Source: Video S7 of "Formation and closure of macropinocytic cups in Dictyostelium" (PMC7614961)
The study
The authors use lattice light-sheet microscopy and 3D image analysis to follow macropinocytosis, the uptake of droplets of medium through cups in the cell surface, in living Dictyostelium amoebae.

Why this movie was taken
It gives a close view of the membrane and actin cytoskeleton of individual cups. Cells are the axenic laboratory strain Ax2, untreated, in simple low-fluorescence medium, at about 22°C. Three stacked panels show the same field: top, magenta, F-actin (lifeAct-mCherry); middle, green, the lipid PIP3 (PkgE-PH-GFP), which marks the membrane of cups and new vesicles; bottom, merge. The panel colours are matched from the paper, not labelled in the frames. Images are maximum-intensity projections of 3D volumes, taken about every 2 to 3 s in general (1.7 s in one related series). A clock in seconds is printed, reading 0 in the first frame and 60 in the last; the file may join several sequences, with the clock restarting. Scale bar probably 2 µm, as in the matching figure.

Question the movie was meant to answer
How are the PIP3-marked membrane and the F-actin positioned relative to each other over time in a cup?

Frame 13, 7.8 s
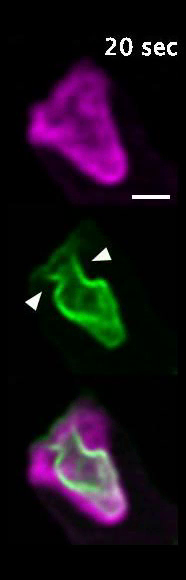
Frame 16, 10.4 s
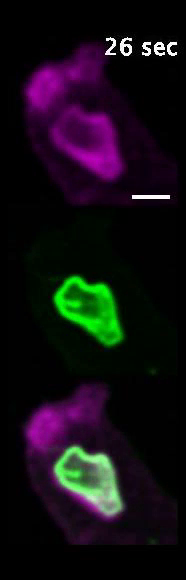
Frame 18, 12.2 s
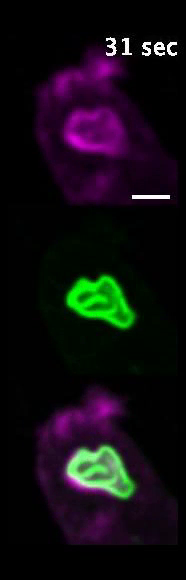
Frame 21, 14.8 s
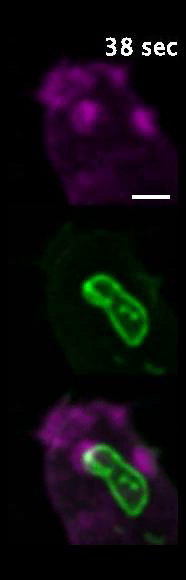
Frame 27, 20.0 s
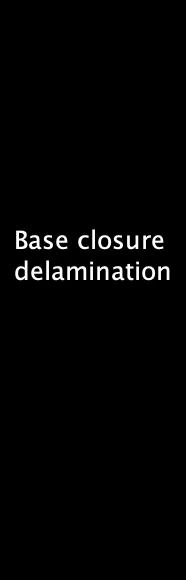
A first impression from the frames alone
A newly sealed macropinosome inflates a round bulb from its bare end while F-actin caps the other end. Seen: the F-actin-poor tail at 31 s becomes a round PIP3-lined bulb on a thin neck at 33 s, while F-actin is concentrated on the opposite, crumpled end. By 38 s the cap is a small patch and the vesicle is two-lobed. Inference: the remaining coat may contract, or polymerize asymmetrically, and squeeze fluid into the unsupported membrane, so uneven uncoating would have a mechanical effect. The narrow neck raises the possibility that a vesicle could divide this way, although no division is seen. The background does not mention this behaviour.

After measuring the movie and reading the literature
Newly swallowed droplet bulges out of actin coat
In one amoeba, a freshly swallowed droplet of medium lost its actin coat at the inner end and within about two seconds bulged out there as a round bulb that grew as the rest shrank, while actin stayed bunched at the other end.

This is one event, in 1 of 4 macropinosomes measured. Force, fluid flow and the motor are untested: that needs 3D volumes, a fluid dye and Arp2/3 and myosin reporters, which the movies do not contain.

What is seen is clear. After the first cup of Video S7 seals, its macropinosome is crumpled and actin-coated. At 22 s its deep end carries the most F-actin; by 31 s that end has about half the signal of the rest (53 against 105-123). At 33 s a smooth, PIP3-lined sphere about 1.5 um wide stands there, and 1.8 um at 35 s, while actin is brightest at the opposite end. By 38 s the cap is nearly gone and the waist is open; by 40-42 s there is one vesicle. It does not divide.

Is fluid moved or added? Estimated as a body of revolution, total volume stays near 9 um3 from 31 to 35 s, while the bulb goes 0, 2.1, 4.0 and the body 8.9, 6.5, 4.9. This favours transfer within one vesicle. It is rough: the same estimate drops from 12.2 before 31 s and to 7.1 at 38 s, higher thresholds give a smaller bulb, and estimated surface rises by about a fifth.

What drives it? Actin stays near the outer end as the vesicle extends inward, as if slipping out of an opened coat. Summed F-actin rises 19% in the frame in which the bulb appears, then falls while the bulb doubles. So the cap does not visibly precede the bulb, and passive bulging remains a serious rival.

Does it repeat? No clear repeat in four other movies, viewed incompletely; one lobe in S1 is ambiguous. The three other measured macropinosomes became up to about twofold polarised without a bulb, one with a slight waist. This speaks against polarity alone as the cause. A larger difference, about eightfold here at 33 s, may matter, but it was measured once the bulb existed.

The source paper shows this cup in Figure 4A but stops at about 29 s, and the text found does not describe the bulb. In human RPE1 cells, uncoating macropinosomes are already known to be squeezed through gaps in their actin coat (PMC8590015). What is left as new is a single Dictyostelium example with a round bulb, an opposite-end cap and rough volume transfer: a modest lead, worth counting over many macropinosomes at faster imaging, asking whether cap brightening precedes bulb growth.

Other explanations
1. Passive recoil or bulging of a vesicle that loses its coat locally, with no active squeeze (28%). For: the paper's evidence that cup membrane is under tension; bulb growth continues as cap signal falls. Against: the vesicle is crumpled, not taut, just before the bulb; three other uncoating vesicles do not bulge.
2. Comet-like propulsion, or a motor dragging the deep end (9%). For: cap at the rear, vesicle moving inward. Against: a pulled end should be a narrow tube, not a 1.5-1.8 um sphere; microtubule contacts in the paper were transient.
3. Fusion with another compartment (4%). For: projected area and estimated surface rise by about a fifth to a quarter. Against: no rise in estimated volume at 31-35 s; deep-quarter PIP3 148 -> 138 at 33 s. At 35 s the bulb is dimmer than the body (101-109 against 131-142), and green clips, so this is not exact.
4. Separate vesicle overlapping in projection (3%). Against: it appears at the tail tip, with continuous outline and lumen at 35 and 38 s, and grows as the body shrinks.
5. Rotation or projection artefact (1%). Against: length, curvature and actin polarity change together within one to two frames.
Myosin-II as driver is untested on this vesicle; the paper did not detect it in cups at any stage.

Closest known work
Nearest, passages opened: PMC8590015 (Phafin2, 2021). In human RPE1 cells, new macropinosomes during actin uncoating look squeezed, are pushed inward, and pass through gaps in the actin and filamin coat (18 and 20 cells). Same: an uncoating vesicle leaving through a gap in a persisting coat. Different: human cells; no volume estimate in the passages I read. What is left as new: one Dictyostelium example with a spherical bulb, an opposite-end actin cap, and rough volume transfer from body to bulb. PMC7616836 (passages opened): coat lost within seconds, no bulb mentioned. PMC3022777 (abstract only): Dictyostelium actin at a concave neck can divide a two-lobed particle during uptake; related mechanics, but during engulfment. PMC8980073, PMC8355319, PMC10309190 (search openings only): macropinosome maturation and formation; no such event in the openings.

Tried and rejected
Fusion, overlapping vesicle, and spliced or repeated frames were tested and disfavoured. Division was looked for through 47 s and not seen. "Any polarised uncoating makes a bulb" was rejected: three vesicles with up to about twofold polarity make none. My earlier wording that those three showed little polarity was wrong and is corrected. The S1 frames 58-63 lobe is unresolved because of low resolution and saturation. Highest-threshold volumes break up on the dimming outline and are reported but not relied on. S7 third-cup shape at frames 67-69 was discarded because the segmentation picked internal bright structures.

